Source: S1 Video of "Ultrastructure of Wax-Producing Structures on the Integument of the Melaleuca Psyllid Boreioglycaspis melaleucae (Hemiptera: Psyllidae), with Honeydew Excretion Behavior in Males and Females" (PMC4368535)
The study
The authors use scanning electron microscopy to examine wax-producing structures on nymphs and adults of this sap-feeding insect, and film adults excreting honeydew, the sugary waste of phloem feeding.

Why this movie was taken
It documents excretion in live, untreated adults of both sexes. Groups of 4-5 adults were caged on excised melaleuca leaves or a piece of young shoot in a 9 cm clear plastic Petri dish and filmed while feeding, through a stereomicroscope with a video camera, either directly or through the dish cover. There are no fluorescent markers; colours are natural. After a title card come eight short clips in sequence: females 1-3 (clips 1-3), female 4 (clips 4-6), then two males (clips 7 and 8). Clips were recorded at normal speed and are played 16 times slower for females and 4 times slower for males. The film lasts about 2 min; no scale is given.

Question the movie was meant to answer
How do adult females and males excrete honeydew, what does the excretion look like, and where does it end up?

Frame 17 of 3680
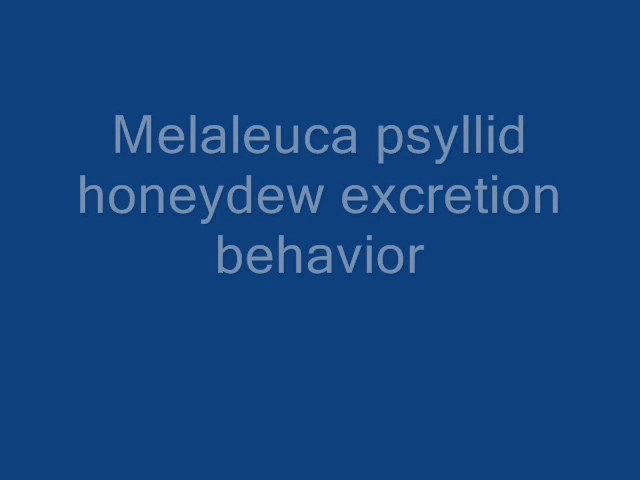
The system is an adult melaleuca psyllid feeding on its host and disposing of the surplus liquid. Psyllids push fine stylets into the leaf or shoot and draw mainly on phloem sap, which is rich in sugar but poor in amino acids. To get enough nitrogen they must process a large volume, and in sap-feeders generally a filter-chamber type of gut helps move excess water and sugar quickly to the hindgut, which expels it through the anus as honeydew. That waste is a hazard to an insect this small, since sticky sugar can foul legs and wings, glue the animal down and feed sooty mould.

Wax offers one defence. In other psyllids, such as the Asian citrus psyllid, females have wax pores ringing the anus and coat their honeydew, then propel it away, whereas males leave clear, sticky droplets behind them. The clips test whether the sexes differ similarly here, in the form of the excreta, the abdominal movement that releases it and where it lands. Because females and males are slowed by different factors, their apparent speeds cannot be compared directly.

No insect is visible yet: this frame is only the title card, so feeding and excretory state are still unknown.

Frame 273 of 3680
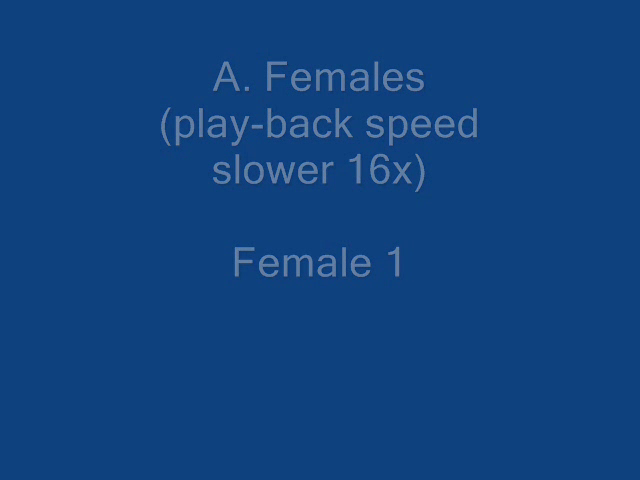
No psyllid has appeared yet, so this interval shows nothing about feeding or excretion. The captions only introduce the first female and say her clip is slowed 16 times.

That slowing matters for reading what she does. One second on screen will be about a sixteenth of a second, roughly 60 milliseconds, of her real behaviour, so an abdominal movement that looks leisurely could be a quick flick. Because the clip was recorded at normal speed and only slowed in playback, it gains no extra time detail: if a pellet leaves the anus very fast, it may jump or blur between successive recorded images, and the release itself could be missed.

In this female, the things to watch are whether the excreta emerge as liquid or wax-coated, whether the abdomen tip moves before or during release, and whether the waste clears her body and the feeding site.

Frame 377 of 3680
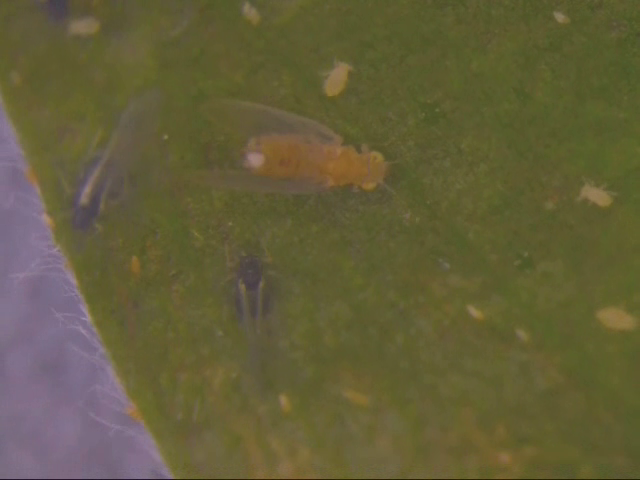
The first female appears to be preparing to excrete: she carries a white mass at the tip of her abdomen from her first appearance and, late in this interval, draws it toward her body while her head stays in place on the leaf. The abdomen is extended backward for most of the clip so far, about 0.15 seconds of real time. Then, over one or two recorded images, it looks shorter, the white patch becomes rounder and sits closer to the thorax, and the wings change attitude around it. She is probably raising the abdomen, which would foreshorten it from above, though telescoping of the segments could contribute.

The white material may be honeydew already coated with wax from pores around the anus, or wax resting there; only its release would settle this. In the Asian citrus psyllid the anus opens on the upper side of the abdomen, and females push the pellet up between the wings before throwing it (PMC3677883), so a raised tip would fit the start of a throw. Nothing has visibly left her yet. Her stationary stance fits feeding, but the stylets are not visible. Small pale, legged individuals nearby are probably young nymphs.

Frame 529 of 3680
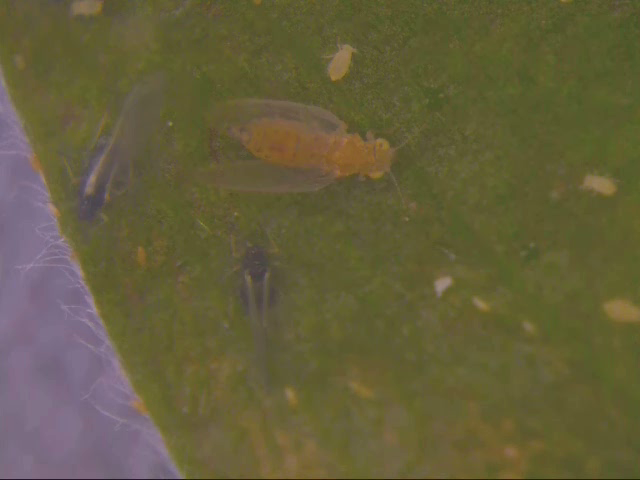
The female throws off her waste as a discrete white pellet, sending it forward past her own head and to her right instead of dropping it behind her. She holds the pellet on the shortened, probably raised abdomen for most of 0.2 seconds of real time, then loses it between one recorded image and the next, about 30 milliseconds apart. In that next image it is a blurred streak beside her head, and her abdomen is already extended again with a bare tip. By about 0.06 seconds after the last held image it rests on the leaf, ahead and to one side, roughly one and a half body lengths from the anus.

The abdomen straightening within the same instant as the launch fits a thrust of the tip that flings the pellet, as described for female Asian citrus psyllids (PMC3677883); a sudden anal squeeze could add to it. The landed pellet stays white and compact, without visibly wetting the leaf, as expected if wax encloses the honeydew; the wax is inferred from its appearance. The throw clears her body but not the leaf. Her head hardly shifts, so she may still be feeding.

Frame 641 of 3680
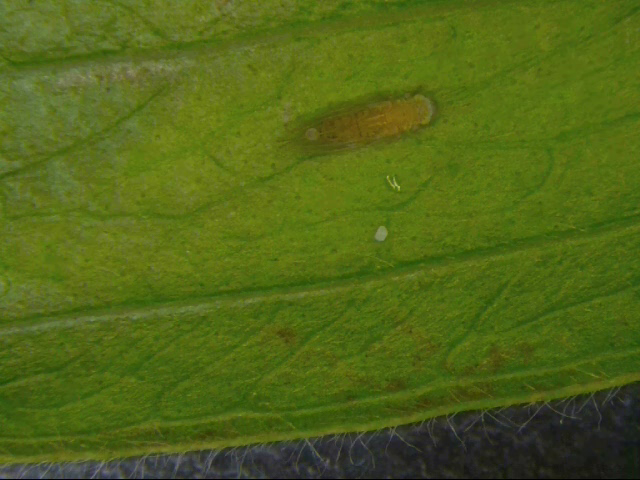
The record moves to a second female, so the change of scene is not a continuation of the first animal's behaviour. She is resting on the leaf blade between two veins, and she appears to hold excreta ready at the anus: a small, round, pale body sits at the narrow end of her abdomen, where the wing tips project beyond it, so her head is probably the blunt opposite end. This could be a honeydew pellet acquiring its wax coat, but it could also be the pale abdomen tip itself. Only its release would decide.

A compact white pellet already lies on the leaf beside her, roughly a body length from the anus. It resembles the one the first female threw and shows no obvious wet halo, which is consistent with wax holding the sugary liquid in. Its source is unknown, because it was there when the clip opened and other adults shared the cage. The curled white threads nearby may be shed wax filaments. No launch is visible yet.

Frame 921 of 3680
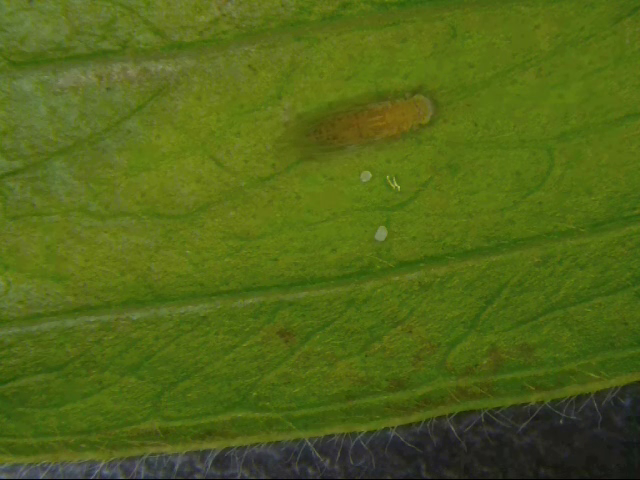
The second female ejects the round body she was holding, which settles the earlier doubt: it was an excreted pellet, not her abdomen tip. She first keeps it at an extended abdomen for about 0.2 seconds of real time, looking dull beneath the folded translucent wings. Then her abdomen shortens in view, the wings blur and fan outward, and the pellet comes up between them and turns bright white within one or two recorded images. That jump is too abrupt for wax building up; the pellet has simply been uncovered.

She holds it there for about 0.13 seconds, with the dark-marked tip of the abdomen showing behind it, begins to extend, and throws it between two images about 30 milliseconds apart. Pushing the pellet up through the wings and throwing it are therefore separate steps, as in the Asian citrus psyllid (PMC3677883); the flight itself is not resolved. The pellet lands to her right and forward of the anus, only about half a body length away, a shorter throw than the first female's, and keeps its shape without visible wetting, again fitting a wax coat. She then shortens the abdomen once more, with nothing at its tip, before settling. Her head stays put, so she could be excreting without interrupting feeding.

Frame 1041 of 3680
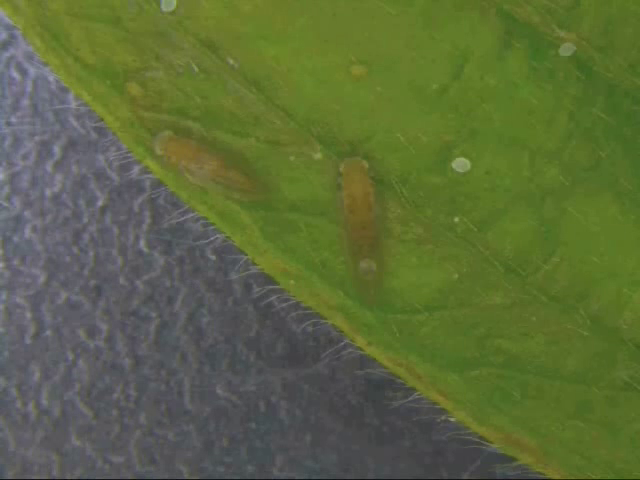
The scene moves to a third female, who seems to be between filling and emptying her hindgut. A small, round, pale body sits near the rear of her abdomen, framed by wings that extend past it. The second female held a similar body before ejecting it, so this is probably a honeydew pellet being held at the anus while wax coats it, though only its release would show that it isn't the abdomen tip. Her abdomen is extended and not visibly raised, so she has not yet taken up the throwing posture.

Her head lies beside a vein, a plausible place for the stylets to reach phloem, though they can't be seen. A second adult rests nearer the hairy leaf margin.

At least three compact white pellets already lie on the blade, roughly one to more than two body lengths from her anus. They fit repeated throws of dry-surfaced waste, but either adult, or one now elsewhere, could have made them. The leaf is clearly collecting pellets; their scatter keeps them off the insects.

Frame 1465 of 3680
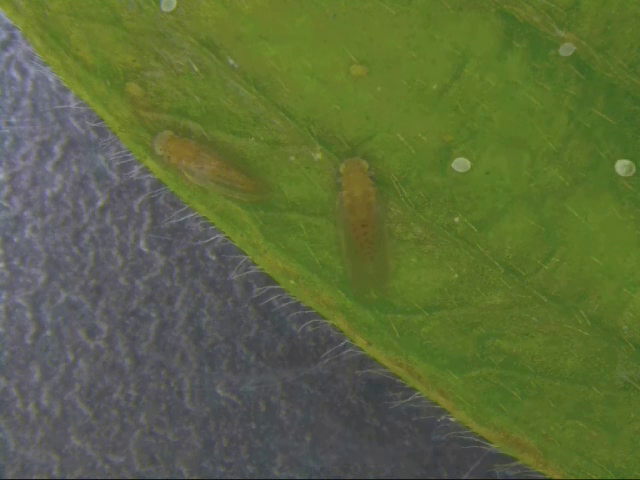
The third female completes a throw, confirming that the round body she was holding was excreta and not her abdomen tip. She keeps the pellet beneath her folded wings for about 0.4 seconds of real time, during which its dull look hardly changes. Then her abdomen shortens in view, her wings part, and the pellet comes up between them, turning bright white within a single recorded image. So it was already pale and only veiled by the wings. She holds it above them for nearly a quarter of a second, drawing it toward the thorax and then partly extending again, so presenting the pellet and throwing it are separate steps.

The launch falls between two images: in the second her abdomen is fully extended with a bare tip and the pellet is a blur beside it. It is still in flight near its landing place one or two images later, and lies on the leaf about 0.12 seconds after the last held image. Extension coinciding with launch fits a thrust of the abdomen tip, although an anal squeeze could contribute. The pellet lands to her right, level with her head and more than two and a half body lengths from her anus, then shifts by about a third of its own width without smearing, consistent with a dry wax coat. Her head hardly moves and her neighbour stays put, so feeding may continue undisturbed.

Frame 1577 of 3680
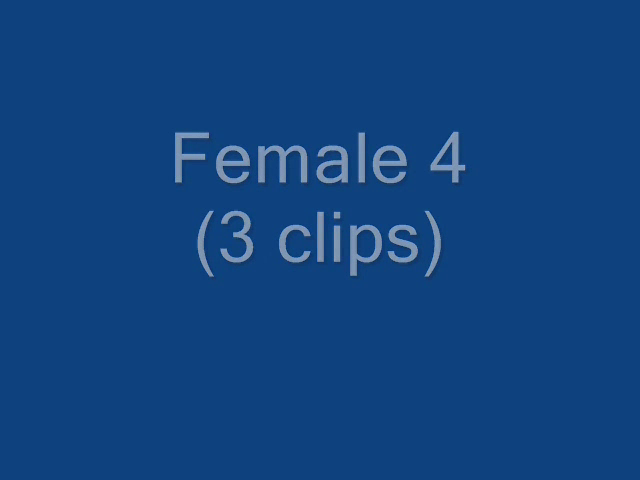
No psyllid is in view during this interval: the third female's clip has ended, and a caption introduces a fourth female with three clips, so nothing new is learned about feeding or excretion.

The repeat clips add a useful test. The first three females each threw a compact white pellet after what was probably an abdominal lift, and all three threw it to their right, but the distance ranged from about half to more than two and a half body lengths. With one throw apiece, that spread could reflect differences between females or variation from throw to throw in pellet mass, aim or muscle effort. If the fourth female's clips show separate throws, they can reveal whether one animal repeats the same lift, direction and distance. They cannot give her excretion rate unless the time between clips is known, because hindgut refilling and wax coating could go on unseen in the gaps.

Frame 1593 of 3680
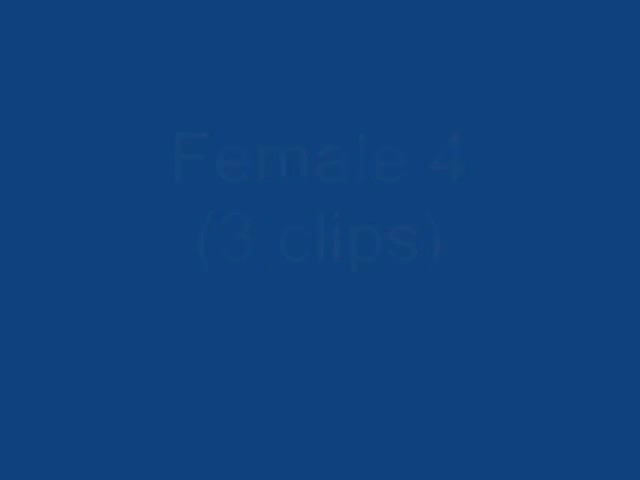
The fourth female has not appeared yet; only her caption fades out, so this interval adds nothing about feeding, wax coating or the throw. The working picture stays as the first three females left it: each held a compact, probably wax-coated pellet at the anus, apparently raised her abdomen, then lost the pellet within a small fraction of a second to a spot on the leaf clear of her body.

When her first clip opens, her starting state will matter. A pellet already at the anus would mean that its formation and coating were missed, as with the second and third females, whereas a bare tip could let us see honeydew emerge and show whether it is white from the start or turns white as wax covers it.

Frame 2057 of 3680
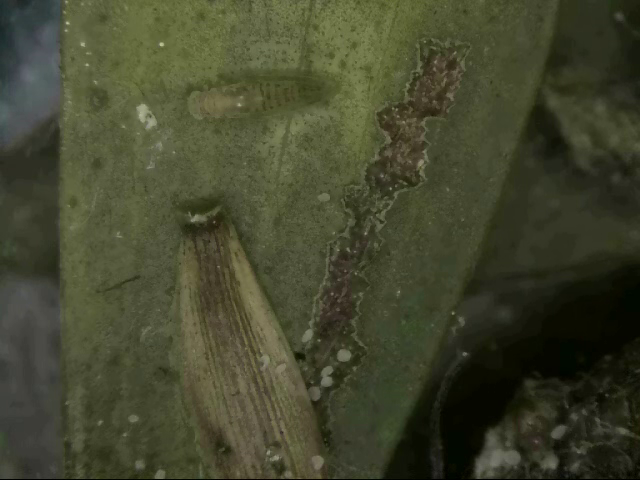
The fourth female also throws a pellet, but only after presenting it twice, and she sends it to her left. The round body is already at her abdomen tip when the clip opens, dull beneath the wings, so its formation and wax coating are missed again. After about 0.15 seconds of real time her abdomen shortens in view, its dark bands crowd together, the wings part, and the pellet comes up between them. She lets the abdomen back, then shortens it a second time with the pellet still held.

For the last 0.1 seconds or so the pellet sits as a sharp white block above wings that have closed again, while the abdomen is indistinct beneath them. This resembles the Asian citrus psyllid, whose females leave the pellet between the wings before striking it away with the abdomen tip (PMC3677883). It then vanishes between two recorded images, nearly half a second after it first emerged, and a new white pellet lies beside the long leaf scar within about 0.05 seconds. It rests a little under one body length from her anus, roughly level with the abdomen tip, so a forward course past the head isn't fixed. Her head and thorax stay in place, compatible with continued feeding. Similar pale bodies lie farther along the scar; they may be older pellets, but their source is unknown and eggs can't be excluded for all of them.

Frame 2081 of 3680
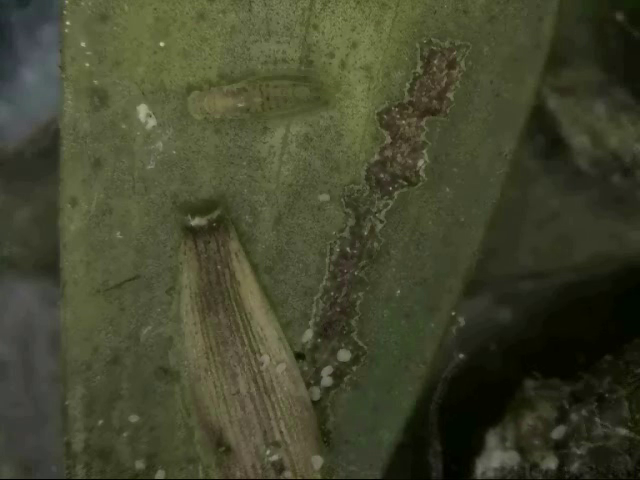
The fourth female throws nothing in this interval; the record jumps to her second clip, where she already carries the next pellet. For most of the interval her abdomen stays extended with its dark bands showing and its tip bare, as after the throw. Then, from one image to the next, a dull round body sits at the abdomen tip beneath the wings, the wing edges stand out more clearly, and the banding becomes less distinct.

A whole pellet could not plausibly form, coat and settle between two adjacent images, so this is a join between clips, and the two postures are separated by an unknown time. The hindgut refilled and the honeydew was probably coated during that gap, unseen. Female Asian citrus psyllids go 20 to 30 minutes or longer between pellets (PMC3677883), so the gap may be long.

The first pellet still lies beside the scar, compact and without visible wetting even after this added time, which supports a coat that holds the liquid in. Her head and thorax are where they were, as expected if she kept the same feeding site.

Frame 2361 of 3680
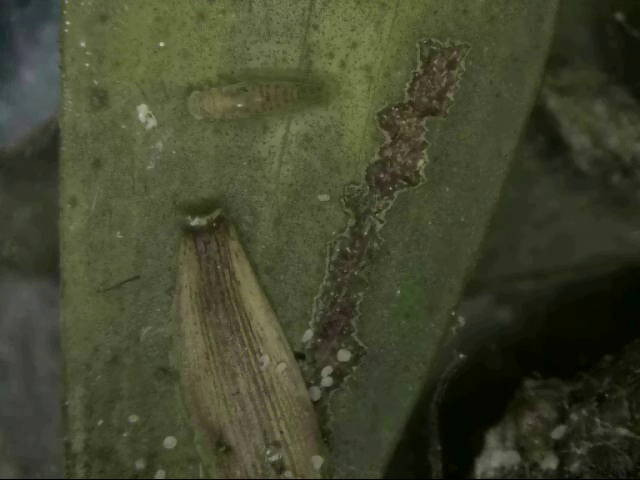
The fourth female throws a second pellet, and it goes much farther than her first. She carries it at an extended abdomen, dull beneath the folded wings, for about 0.15 seconds of real time. Her abdomen then shortens in view, its dark bands crowding together as the wings part, and the pellet comes up between them, which fits an upward bend, though segments telescoping could contribute. This time she presents it only once, for about 0.1 seconds, before it disappears between two recorded images.

Her dark-marked tip stays exposed, bare and still drawn in, for roughly another 0.15 seconds before the wings close over an extended abdomen. The new white pellet reaches the leaf within about 0.1 seconds of launch, beyond the dried, striped plant piece and on the same side, her left. It lies a little over three body lengths from her anus, just ahead of her head, whereas her first landed less than one away. One animal can therefore vary her throw widely, probably through aim, muscle effort or pellet mass. Her head stays put, so feeding may continue.

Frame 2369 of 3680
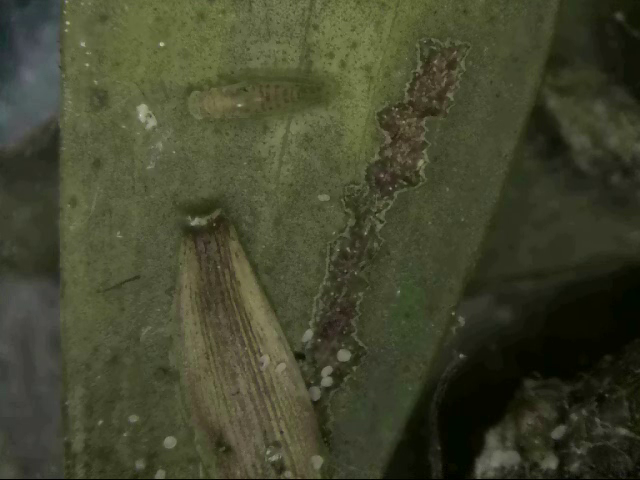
The fourth female does nothing visible here: her abdomen stays extended with its bands spread and no pellet at the tip, her wings stay folded, and her head and thorax stay in place. The pellets on the leaf keep their positions and compact shape, with no wet spread.

Only about 17 milliseconds of her real time pass, probably less than the gap between two images recorded at normal speed, so this stillness says little about her physiology. It cannot show whether her hindgut is refilling or whether she is still drawing sap. It does fit the extended, empty-tipped posture being where she returns after a throw.

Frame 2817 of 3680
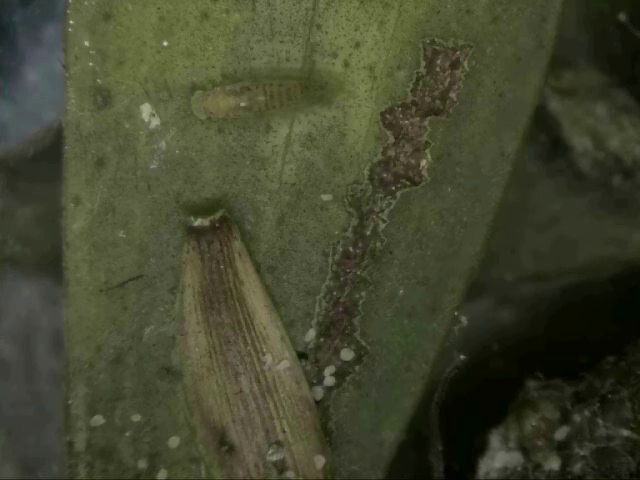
The fourth female throws a third pellet, again far from her body and to the same side. She already carries a round body when her third clip opens, abruptly reloaded across a join, so its formation again goes unseen. The pellet looks dull for the first half second of real time, because it lies beneath her translucent wings. It turns pale abruptly when it comes up between them, so the change shows it being uncovered and not wax accumulating.

Her abdomen draws in slowly under the wings for about 0.1 seconds, then shortens more strongly as the wings part, and she presents the pellet above them for about 0.15 seconds. It is gone in the next recorded image and on the leaf about 0.05 seconds later. Her bare, dark-marked tip stays exposed for about 0.1 seconds before the abdomen extends and the wings settle, as after her second throw.

The new pellet lies beyond the dried plant piece, a little over three body lengths from her anus. This matches her second throw in distance but lands farther ahead of her head, so aim can vary even when range is similar. She keeps her stance throughout, compatible with uninterrupted feeding.

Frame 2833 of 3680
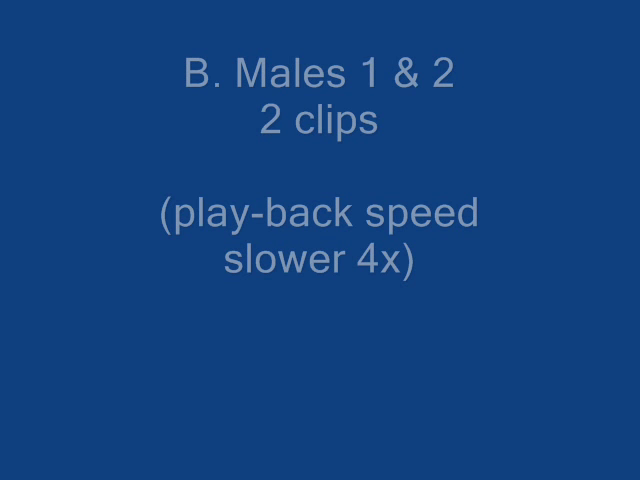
No psyllid behaviour is visible here: the fourth female's last clip has ended, and a caption introduces two males, slowed only four times, so one second on screen is about a quarter of a second of real time.

The females leave a consistent basis for comparison. In six throws by four animals, each moved a compact pellet with a probable abdominal lift, held it for about 0.1 to 0.5 seconds of real time, then cast it to one side within a single recorded image. The pellets landed about half to a little over three body lengths away on the leaf, without visible wetting. The moment honeydew emerged and was coated was never seen, so the wax shell remains an inference.

Males probably face the same surplus of sugary fluid when they feed on phloem. If they lack an effective wax coat, their honeydew should look clear and liquid and might cling to the body or leaf. The test is whether they also lift and throw, or simply release a droplet behind the abdomen.

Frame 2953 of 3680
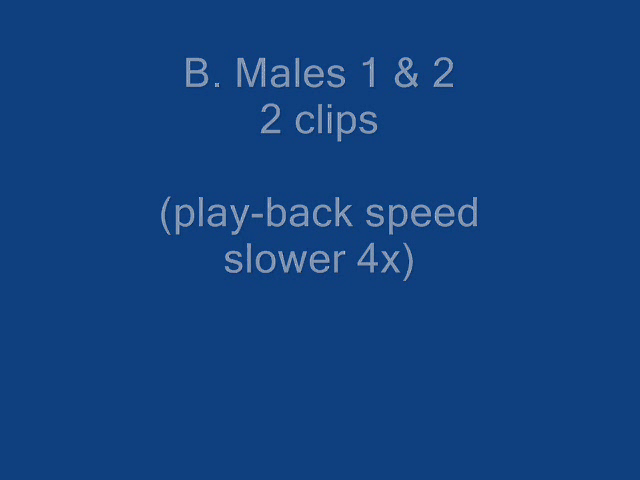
No male has appeared yet; the caption merely fades in and out, so nothing is added about how males excrete or whether they coat their waste.

Male anatomy gives a reason to expect a different act. In psyllids generally, the male anus opens at the tip of an upright tube, the proctiger, above the genital claspers, whereas the female's opens on the upper side of her terminal segments, ringed by wax pores in many species. A male could therefore place a droplet behind him without first lifting the abdomen over the wings, though whether this species does so is still open.

The milder slowing may mean the authors found male excretion slow enough to follow more easily, but that is a guess. What matters when the clip opens is whether the droplet is clear or white, and whether it is thrown or left behind.

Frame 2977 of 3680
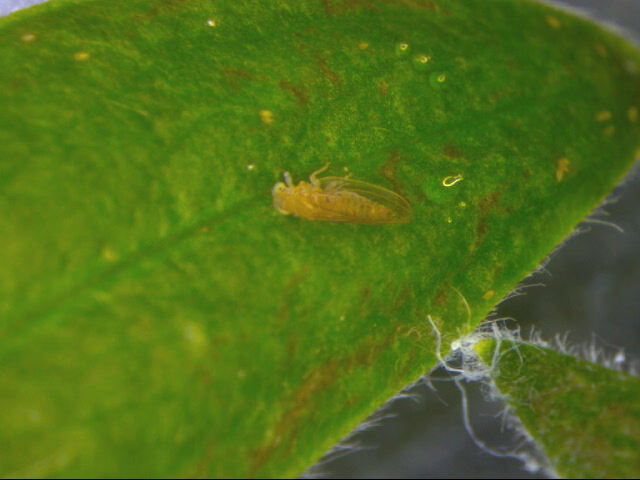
The first male rests with his head over the midrib, a plausible route to phloem, and the leaf around him already carries waste of a different kind from the females' pellets. Several glassy droplets let the leaf show through, with bright highlights on a smooth liquid surface, as expected for honeydew with little or no wax coat. One larger, elongated droplet and two small ones lie behind him, within about half a body length of his wing tips. The larger one has perhaps spread or formed by merging, which bare liquid can do.

Their source is unproven, because they were there when the clip opened and other adults shared the cage. Three more droplets lie about a body length from his abdomen tip, off to one side, so "left directly behind" may be too simple.

His abdomen is extended under the wings with no droplet evident at its tip, and no release is seen yet.

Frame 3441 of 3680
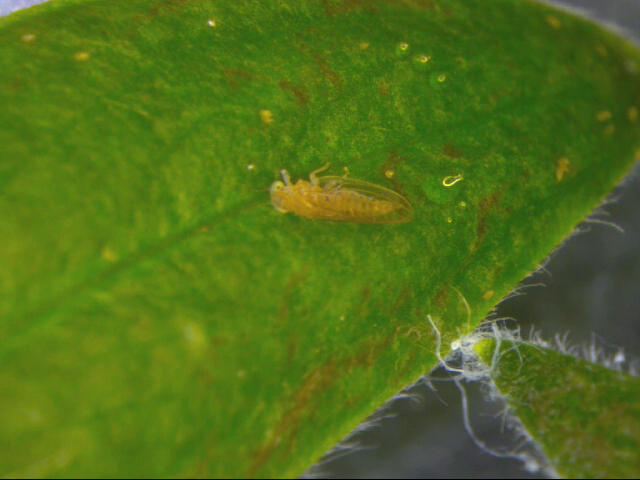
The first male sets a small droplet down on the leaf by touching it off from his abdomen tip; he does not throw it. His abdomen bends to one side past the wing edge and down toward the leaf, until the slender terminalia, which carry the anal tube, reach the surface about half a second of real time after the bend begins. A glossy droplet appears exactly at the point of contact, and as the tip draws back the droplet stays behind on the leaf. He then curls the abdomen further from it, holds the tip clear for a while, and slides the abdomen back under the wings.

The whole act takes a little over 2 seconds of real time, much slower than the females' throws. Male Asian citrus psyllids likewise bend the abdomen tip downward and lay a clear droplet gently in 2 to 3 seconds (PMC3677883). The bend turns an anus that normally faces up toward the leaf, so liquid waste need not run over the body or wings.

The droplet rests about a third of a body length from his resting abdomen tip. It looks translucent and glossy rather than white, as expected for honeydew with little or no wax, though the scar beneath affects its look. His head stays over the midrib, compatible with continued feeding.

